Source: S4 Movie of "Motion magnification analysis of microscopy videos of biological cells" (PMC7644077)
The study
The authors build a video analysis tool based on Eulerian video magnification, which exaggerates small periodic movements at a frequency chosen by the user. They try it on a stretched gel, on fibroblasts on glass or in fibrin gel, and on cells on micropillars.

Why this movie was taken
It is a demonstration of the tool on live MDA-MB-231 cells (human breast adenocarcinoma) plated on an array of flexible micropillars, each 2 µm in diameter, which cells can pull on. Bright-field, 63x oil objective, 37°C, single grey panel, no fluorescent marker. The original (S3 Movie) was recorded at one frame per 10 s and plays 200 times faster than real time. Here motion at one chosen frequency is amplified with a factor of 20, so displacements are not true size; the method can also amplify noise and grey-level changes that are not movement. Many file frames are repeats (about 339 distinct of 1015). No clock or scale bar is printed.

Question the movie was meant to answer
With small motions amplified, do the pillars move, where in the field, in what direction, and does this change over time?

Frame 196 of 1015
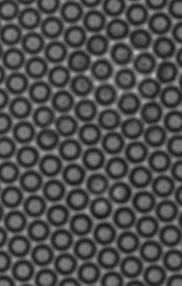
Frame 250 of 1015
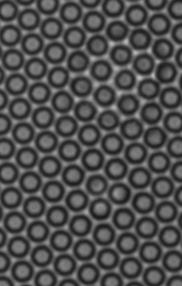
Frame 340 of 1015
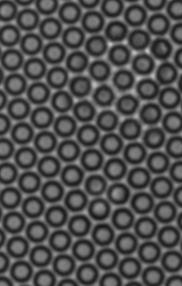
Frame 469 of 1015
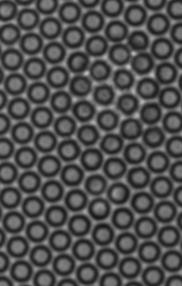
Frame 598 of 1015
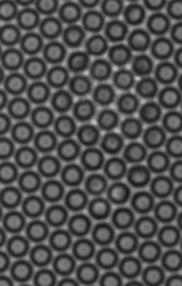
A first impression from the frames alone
Brief, near-simultaneous engagement of many scattered distant posts. Seen: at frames 406 to 435 several separate tops well outside the ring are shaded (left flank, lower left, lower right, upper-left corner), and most are clear by frame 464. Notes: those below and beside the cell lean inward by about 0.15 µm and recover, while two in the upper-left corner lean away. The far-right border is letting go in the same stretch. Inference: the cell may send out or load several thin processes together when one margin detaches, or a second cell may be probing the field. Simultaneous engagement at separate sites suggests a shared trigger rather than independent chance contacts, but it is a single episode.

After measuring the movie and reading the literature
One probing fan, not many scattered contacts
In one cell, the scattered posts that briefly bend below it are most likely the rim of one sheet-like extension that creeps out over about two and a half minutes and then lets go, while the posts bending in the upper-left corner look like the work of a separate neighbour.

A breast cancer cell sits on flexible posts. In the amplified movie, posts well outside it darken and bend around frames 406-464, then recover. The first reader saw scattered, near-simultaneous contacts and suspected a shared trigger.

What could not be tested comes first: there is no membrane marker, no second cell, and only one case from which to judge cause. The test for outward order was not significant (p=0.10).

The bending is real. It is in the unamplified parent movie, where corner posts move about 1.5 pixels against blank-post noise of 0.02. Blank posts stay still while brightness flickers, and 32 of 87 tracked posts never move. The amplified movie runs 28 file frames, about 93 s, behind its parent, so its times must be shifted.

Engagement is not simultaneous: nine of nine lower posts start over a span of 160 s. Difference images show a patch growing down from the cell margin, including posts between the conspicuous ones, and the two corner posts lean toward each other. I infer one sheet-like extension with a loaded rim. Two separate arms remain possible: when the same corners were pulled again about 400 s later, two posts between them stayed still.

Release looked tighter. Five of nine lower posts lost half their load within 33 s, and a top margin post let go in the same stretch. But this is one of two episodes: in the second, the corners released more than 200 s apart. A neighbouring top post stayed shaded throughout, and the supporting p value of 0.014 pooled the two top posts after looking. I do not claim cell-wide unloading.

The upper-left posts lean upward, away from this cell, are not joined to the fan, and are active at other times. Their coincidence with the lower release is within chance (p=0.12). A neighbouring cell is the simplest source, though its body is out of view.

A detachment trigger is untested. Two right-border posts recovered just before the first lower onset, while the top post released as the fan collapsed.

The source paper already reports bursts, pillar populations changing as the cell extends, waves between top and bottom, and collective pulling. Exploratory protrusion-retraction cycles are well known. What is left is a post-by-post timing of one such cycle, and a warning about the time offset of the amplified movie. The figures of this experiment, S7 and S8, could not be displayed; only their text was read.

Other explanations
1. Two or more separate arms or thin processes: about 25%. For: the largest pulls are at two corners, and in episode 2 the posts between them did not move. Against: intermediate posts change in episode 1.
2. One shared trigger for all sites including upper-left: about 5%. Against: onsets spread over 160 s; upper-left and lower release coincidence p=0.12.
3. Margin detachment triggers outgrowth: about 15%, untested as a cause. For: (162,48) and (154,138) leave the shaded state at S3 about 349-353, just before first lower onset 359. Against: the top post releases about 421, with the collapse; I found no matching detachment test for episode 2.
4. Second cell for the lower posts: about 5%; the patch grows from this cell.
5. Focus, illumination or amplification artefact: under 2% for existence, but S4 times and sizes are distorted.
6. Chance overlap of upper-left with lower field: likely; p=0.12 and upper-left posts are moving 23% of the time.

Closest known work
Nearest: PMC7644077 (source, opened). Same cell; already describes bursts, pillars changing as the cell extends, waves and collective pulling. Left as new: post-by-post timing of one extension and the S4 time offset.
PMC10724141 (opened, passages): A431 cells make spontaneous exploratory protrusion-retraction cycles coupled to Rac then Rho. Same type of behaviour; different cell, no pillar readout.
PMC8942371 (opened, passages): protrusion-retraction cycles as probing, with Rac1 change preceding traction change. Same type; labelled sensors, no pillars.
PMC7380942: abstract only; Rho/Rac waves coordinating front and rear.
Searches did not surface the Wolfenson and Feld pillar papers the source cites, so those nearest pillar studies were not read.

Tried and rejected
Near-simultaneous engagement: rejected, 9 of 9 lower onsets spread over 160 s. Single episode: rejected for the two lower corners. Illumination, drift or focus: rejected by blank posts. Shared trigger with upper-left: not supported (p=0.12). Synchronous release as a general rule: rejected, 1 of 2 episodes. Outward order: not significant (p=0.10). The top group in the p=0.014 test pooled (116,30) with (139,39), which did not let go then, so that value is weak. A fixed shading threshold from blank posts was spoiled by one badly fitted post. A first tracking script returned nothing and was rewritten.

